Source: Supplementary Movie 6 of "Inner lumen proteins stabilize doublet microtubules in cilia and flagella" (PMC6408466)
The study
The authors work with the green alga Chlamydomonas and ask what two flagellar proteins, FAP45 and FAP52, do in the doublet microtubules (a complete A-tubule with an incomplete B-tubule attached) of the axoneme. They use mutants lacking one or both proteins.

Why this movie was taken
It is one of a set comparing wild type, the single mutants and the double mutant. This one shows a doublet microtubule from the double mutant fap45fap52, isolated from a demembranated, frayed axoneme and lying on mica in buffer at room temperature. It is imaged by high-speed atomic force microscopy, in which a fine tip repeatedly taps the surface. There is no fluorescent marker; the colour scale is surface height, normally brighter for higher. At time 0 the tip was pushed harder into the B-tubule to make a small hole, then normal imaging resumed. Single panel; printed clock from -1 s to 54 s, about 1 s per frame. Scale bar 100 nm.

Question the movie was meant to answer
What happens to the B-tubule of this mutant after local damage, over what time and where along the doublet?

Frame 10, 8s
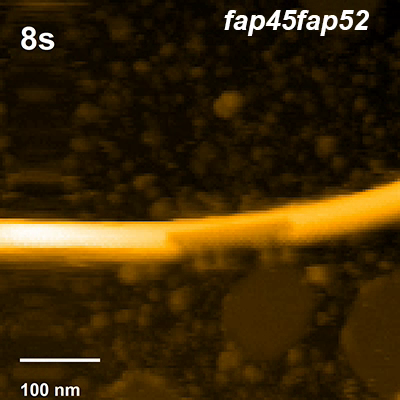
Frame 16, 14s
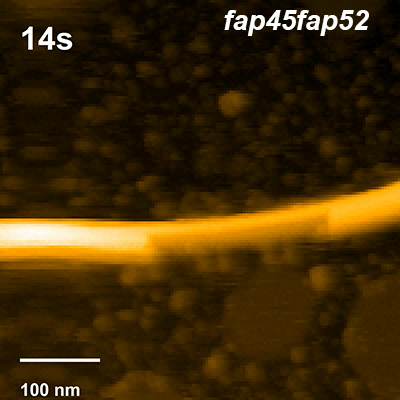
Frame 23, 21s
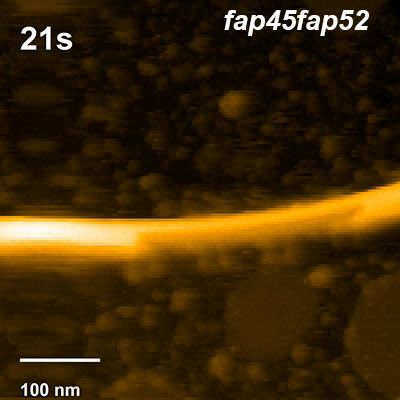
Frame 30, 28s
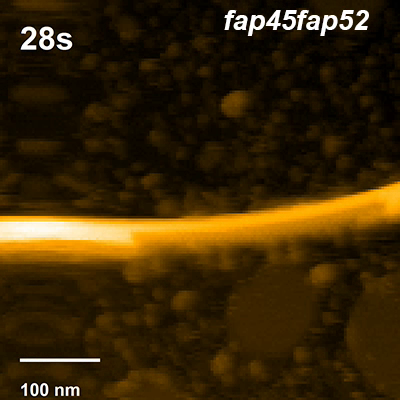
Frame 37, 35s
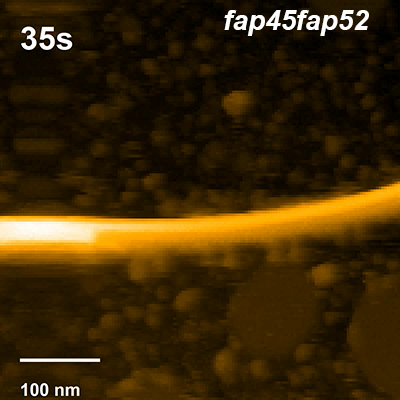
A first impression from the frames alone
The outer flank of the remaining B-tubule appears to sink ahead of the longitudinal front. Close up, the tall plateau of the thicker-side wall seems to narrow over time, while a lower shelf along the outer flank becomes distinct well beyond the cut end. Around 10-11 s the boundary between plateau and shelf is arched, so the flank looks lowest within the standing stretch and not only at its tip. By about 28-33 s the plateau is clearly narrower than before damage. The earlier notes treat the ledge mainly as something left ahead of the end. This suggests a second, sideways mode of failure: outer B-tubule protofilaments may loosen, sag toward the mica or detach from one junction before the end arrives. Cryo-EM work places FAP52 near the inner junction and FAP45 along neighbouring protofilaments, so sideways opening would be plausible without both. Horizontal streaks and imperfect tip tracking at this tall stretch could also alter the flank profile.

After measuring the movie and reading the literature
Apparent wall sinking is partly sideways filament shift
In one movie of a damaged flagellar doublet, the still-standing wall seems to narrow before the retreating end arrives, but over half of this is a sideways shift of the filament, and the small remainder is no larger than width changes seen in a control movie where the damage hardly spreads.

What cannot be tested comes first: there are no trace/retrace or raw heights, and only one double-mutant movie, so the cause of any small flank change stays open.

The first reader saw the tall left wall narrow, with a lower shelf along its flank, before the retreating end arrived, and suggested that the B-tubule opens sideways. The narrowing is there at fixed image positions: the plateau's outer edge moves inward by about 5 px (6 nm) between 1-9 s and 25-33 s, with an excursion at 10-11 s.

More than half of this is not narrowing. The opposite edge, on the A-tubule side, moves the same way (r=0.80), and so does the A-tubule already stripped of its B-tubule (r=0.91), while bumps on the mica beside them stay still. Profiles aligned on that edge keep a loss of 2.0-2.6 px at 70-80% height, in 6 of 6 neighbouring columns, and none at half height. This is 2.5-3 nm, less than one scan line (3.3 nm).

Is that remainder sideways failure? Against: the same shoulder loss came at 10-11 s and reversed at 12 s; it does not depend on distance from the end beyond about 25 nm; and on the right side of the same doublet 0 of 4 columns show it before the end arrives, where real wall loss is easily measured. For: the left is narrower than in the one pre-damage frame, and about half of that loss came within 3-4 s of the push, before any displacement. But fap45 and fap52 also narrow by about 2 px after the push, and fap52 narrows by about 3 px late in 11 of 11 columns although its hole hardly spreads. Wild type and fap45 show no lasting change. Width changes of this size therefore occur without a retreating end; tip condition or tracking is a likely but untested reason, as is a small roll.

The shelf is partly a colour contour, at the palette value where orange turns towards white, and part of the outer slope is there before damage and after the plateau is lost.

The paper plots only length lost and I found no cross-sections over time in its text, Figs 4, 5, Supplementary Fig. 7 or the review file. Its fixed axonemes show partial loss of B protofilaments, and static outer-junction work shows sideways opening, so the idea is reasonable. This movie does not show it.

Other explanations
1. True sideways failure (outer B protofilaments loosen or sag ahead of the end): about 12%. For: residual 2-2.6 px (2.5-3 nm) in 6/6 left columns; narrower than before damage; not in wild type. Against: reversed at 10-11 s; half-height width kept; uniform with distance; 0/4 on the right; 1 movie.

2. Tip or feedback change after the hard push, or tip tracking at the tall streaky side: about 35% as a contributor to the residual. For: prompt narrowing after the push in fap45 and fap52 as well; late narrowing in fap52 without a moving end. Against: the right side of this movie and wild type hardly change at 70% height. The deciding trace/retrace comparison cannot be run.

3. Small roll of the doublet: plausible, about 25% as a contributor; keeps half-height width while lowering the shoulder. Not tested.

4. Frame autoscaling or whole-image drift: not supported as main cause, though drift estimates from streaky boxes disagree by 1-2 px.

5. Slanted end: explains the narrower roof within about 25 nm of the end (-3.6 px at 25-29 s), not the far stretch.

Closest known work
Nearest: PMC6408466 (opened): same movie and mutant, lengthwise loss, and static axonemes in which broken B-tubules keep some protofilaments. What would be left as new is only sideways change ahead of the end over time, which is not shown here. PMC10105768 (opened, passages): CFAP77 knockout in Tetrahymena damages the outer junction; different protein, static. PMC12551952 (opened, passages): Cfap77-knockout mouse sperm, B-tubules open at the outer junction in about half the doublets; sideways opening exists, but static and without a poked hole. PMC6994238 (not opened; title and abstract opening only): inner junction structure. Six searches returned no AFM paper describing sideways sagging.

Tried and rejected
Colour autoscaling (background patch constant). Global y drift as cause (bumps beside the doublet static; other boxes vary by up to 1-2 px, so weak). Line-sampling phase (0.3 px at most). My first two-segment height scale exaggerated the shelf at its knot and was replaced by the green channel. Row-offset test: background to the right in the same rows rose by about 9 of 255 at 12 s in one row and not at 20 s; this argues against a row-offset cause of the 20 s step but is not a clean null. 70% width correlates with edge position at only 0.43 and with end position at 0.56, so displacement alone does not explain the residual. My first statement that no control narrows was incomplete: fap52, measured afterwards, does.

